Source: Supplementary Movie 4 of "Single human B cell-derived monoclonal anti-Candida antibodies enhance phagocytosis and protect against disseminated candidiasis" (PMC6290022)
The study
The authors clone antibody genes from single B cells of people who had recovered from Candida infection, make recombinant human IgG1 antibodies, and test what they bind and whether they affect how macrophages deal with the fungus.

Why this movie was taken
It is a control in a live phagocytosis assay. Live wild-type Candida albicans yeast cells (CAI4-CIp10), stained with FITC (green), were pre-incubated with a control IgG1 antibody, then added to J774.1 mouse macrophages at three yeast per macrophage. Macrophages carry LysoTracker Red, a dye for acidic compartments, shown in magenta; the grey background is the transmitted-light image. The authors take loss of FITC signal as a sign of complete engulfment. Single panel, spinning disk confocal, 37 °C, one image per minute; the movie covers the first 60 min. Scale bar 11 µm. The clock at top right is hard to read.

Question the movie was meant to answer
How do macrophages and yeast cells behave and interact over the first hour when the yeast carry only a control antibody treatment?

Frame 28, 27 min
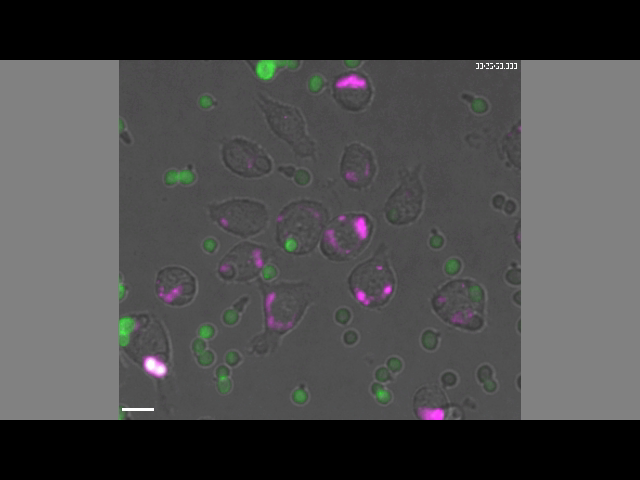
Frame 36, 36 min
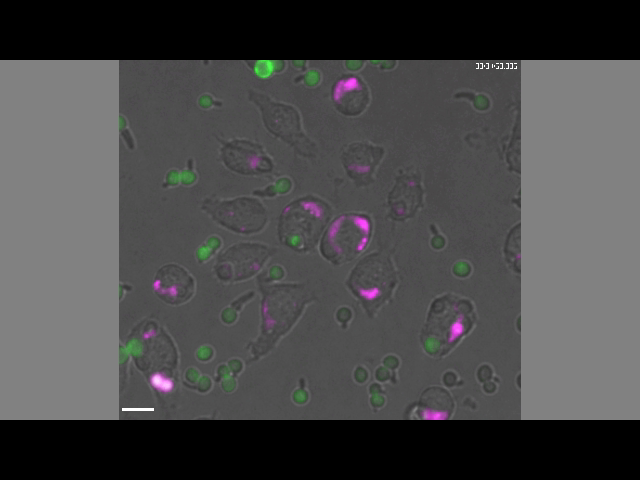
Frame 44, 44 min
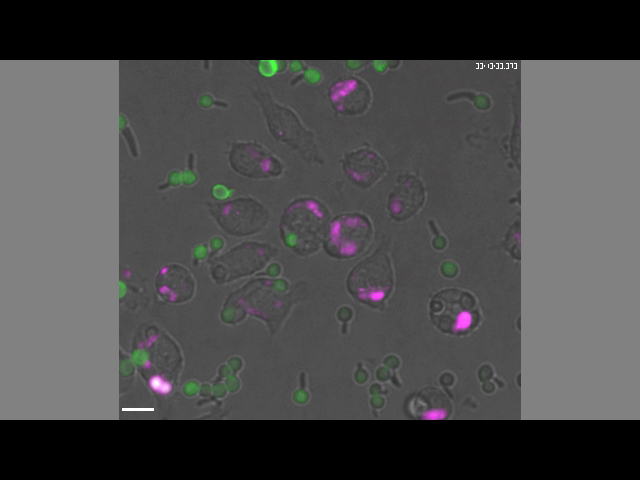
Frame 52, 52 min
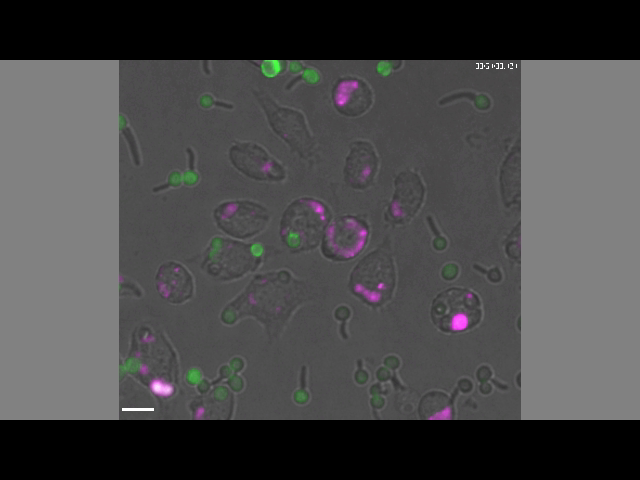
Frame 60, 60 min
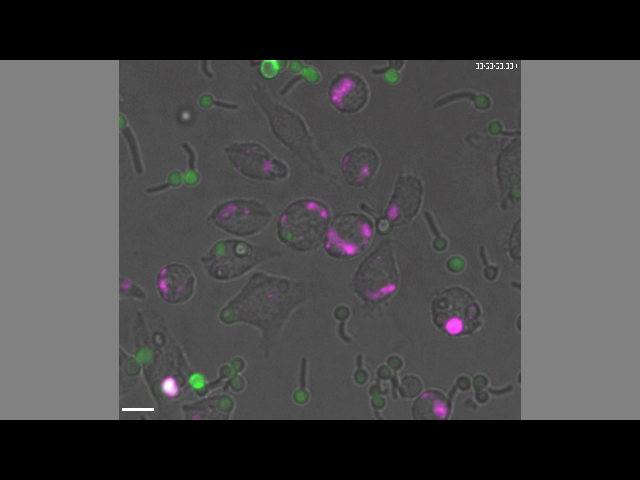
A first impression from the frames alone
An old phagosome seems to swap LysoTracker for FITC and then dims again. Seen, as recorded at 52 min: LysoTracker briefly filled one colourless yeast at 45-46 min, then FITC appeared there at about 47-51 min and faded. Established knowledge: FITC is dim at low pH and recovers when pH rises, and leak and resealing have been described for phagosomes with growing hyphae. Inference: this may be a transient pH rise in a phagosome with a yeast-shaped cargo. The two dyes changing in opposite directions is hard to get from a single focus shift, although rotation of yeast within the cell could exchange which one is seen.

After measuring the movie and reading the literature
Swallowed yeast briefly flashes red, then green
One yeast cell that had already been swallowed and gone dark inside a macrophage turned small and shiny, took up an acid-marking dye for about two minutes, then regained its own green label for a few minutes and lost it again, which may reflect a brief loss of acidity around a damaged yeast.

One swallowed yeast, in one macrophage of the control-antibody movie, changes colour twice. It had lost its FITC and carried no LysoTracker in frames 33-40. At frames 40-41 its outline shrank, its centre brightened and a halo appeared. Four minutes later LysoTracker filled it (frames 45-46); a minute after that FITC returned, peaked at +43 in frame 48, fell to +3 by frame 53, rose slightly at 54-55 and went dark. The first reader's sequence is real; the shrinkage and late rebound were missed. Two neighbouring dark yeasts in the same cell did not show it in the frames compared.

The tests that would settle the meaning are missing: z stacks, calibrated pH, a leak dye and a viability dye. What can be checked is mixed. Settled free yeasts keep steady FITC, there is no frame-wide jump, and frames with similar transmitted profiles have very different FITC. But the centre's contrast also changed during the event, a neighbour blinked green for one minute soon after uptake, and a yeast in another cell dipped and recovered. Local movement in z therefore remains a serious rival.

None of the four other movies shows the full sequence. FITC return in internal yeasts occurs in two: flickering in one AB119 cell, where movement is possible, and in one AB120 macrophage that seems to die, where LysoTracker falls as several internal yeasts turn green together. The second case shows that the two dyes can change in opposite directions in this assay, although the cell also rounds up.

FITC dims in acid and LysoTracker needs acid (established knowledge), so a short loss of acidity is the best reading, at about even odds. Such flashes were measured by Westman and colleagues at about 3 h and attributed to hyphae tearing the phagosome, followed by repair. Here no hypha is visible. Alonso and colleagues report that LysoTracker entry and a refractive change mark fungal death, so yeast damage might be the trigger; but the optical change came first and the dye did not stay. Leak, resealing and cause are untested.

The source paper uses FITC loss only as an engulfment end point, and nothing I read in its text, Figs 8 and 9, or the searched supplements mentions FITC returning. A modest caution follows: FITC can return in a yeast that appears internal. This is one possible early case of a known phenomenon.

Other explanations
1. Movement in z, tilt, or two stacked yeasts, about 30% (raised). For: bright core and halo resemble out-of-focus yeast; B blinked and the central yeast dipped; core contrast changed at 46-47. Against: similar profiles in 44, 48, 51; A in focus and dark at 33-39; LysoTracker filled the same disc just before. Needs a z stack; cannot be run.
2. Yeast damage or death with the dye events downstream, about 20%, and able to be the cause of the pH flash, so it overlaps with it. For: shrinkage and bright core at 40-41, LysoTracker fill at 45-46; in PMC11482207 LysoTracker entry, refractive change and growth arrest coincide at death. Against: here the optical change came four minutes before the dye, and LysoTracker did not stay. Needs a viability dye; cannot be run.
3. A new yeast arriving, about 6%. For: new yeasts are green and fade after uptake (body B). Against: body in place from frame 33, no arrival seen at 45-48.
4. Expulsion and re-uptake, about 6%. For: the body is at the cell edge with a halo. Against: no exit seen; published expulsion was rare and took about 40 min.
5. Macrophage death as in AB120: under 3%; this cell keeps a bright LysoTracker body throughout.
6. Global focus, bleaching or display artefact: under 3%.

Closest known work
Nearest: PMC6134096 (opened): ratiometric FITC shows transient, repeatable pH flashes in C. albicans phagosomes in RAW cells at about 3 h, explained by hyphal stretching with tears and repair; unpublished evidence there links re-acidification to LAMP-positive fusion. Same: transient FITC rise in an acidic Candida phagosome. Differs: no visible hypha here, under 1 h, and a LysoTracker pulse just before.
PMC11482207 (opened): LysoTracker entry coincides with refractive change, growth arrest and GFP loss, a death proxy. Same: optical change and whole-body fill. Differs: no FITC recovery, longer times.
PMC4324242 (opened): same assay type; LysoTracker penetrates dead yeast. No colour swap in the passages read.
PMC3953444 (opened): population LysoTracker/FITC ratio in fixed cells; no single-phagosome flash in the passages read.
PMC3430864 (opened): non-lytic expulsion, rare and slow.
PMC6199499 (search listing only, not opened): commentary on PMC6134096.
Left as new: only the order of events in one yeast-form cell (shrinkage, LysoTracker fill, FITC flash), not a mechanism.

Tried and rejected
Global focus or drift; repeated frames or gain jumps; swap with body B; newly arriving yeast; macrophage death for this cell. Automatic magenta-to-green detector finds the target at frame 47 but mostly catches moving yeasts and lysosomes, so it gives no rate. Not rejected: local z movement. Not done: a denominator of all dark internal yeasts in the movie.

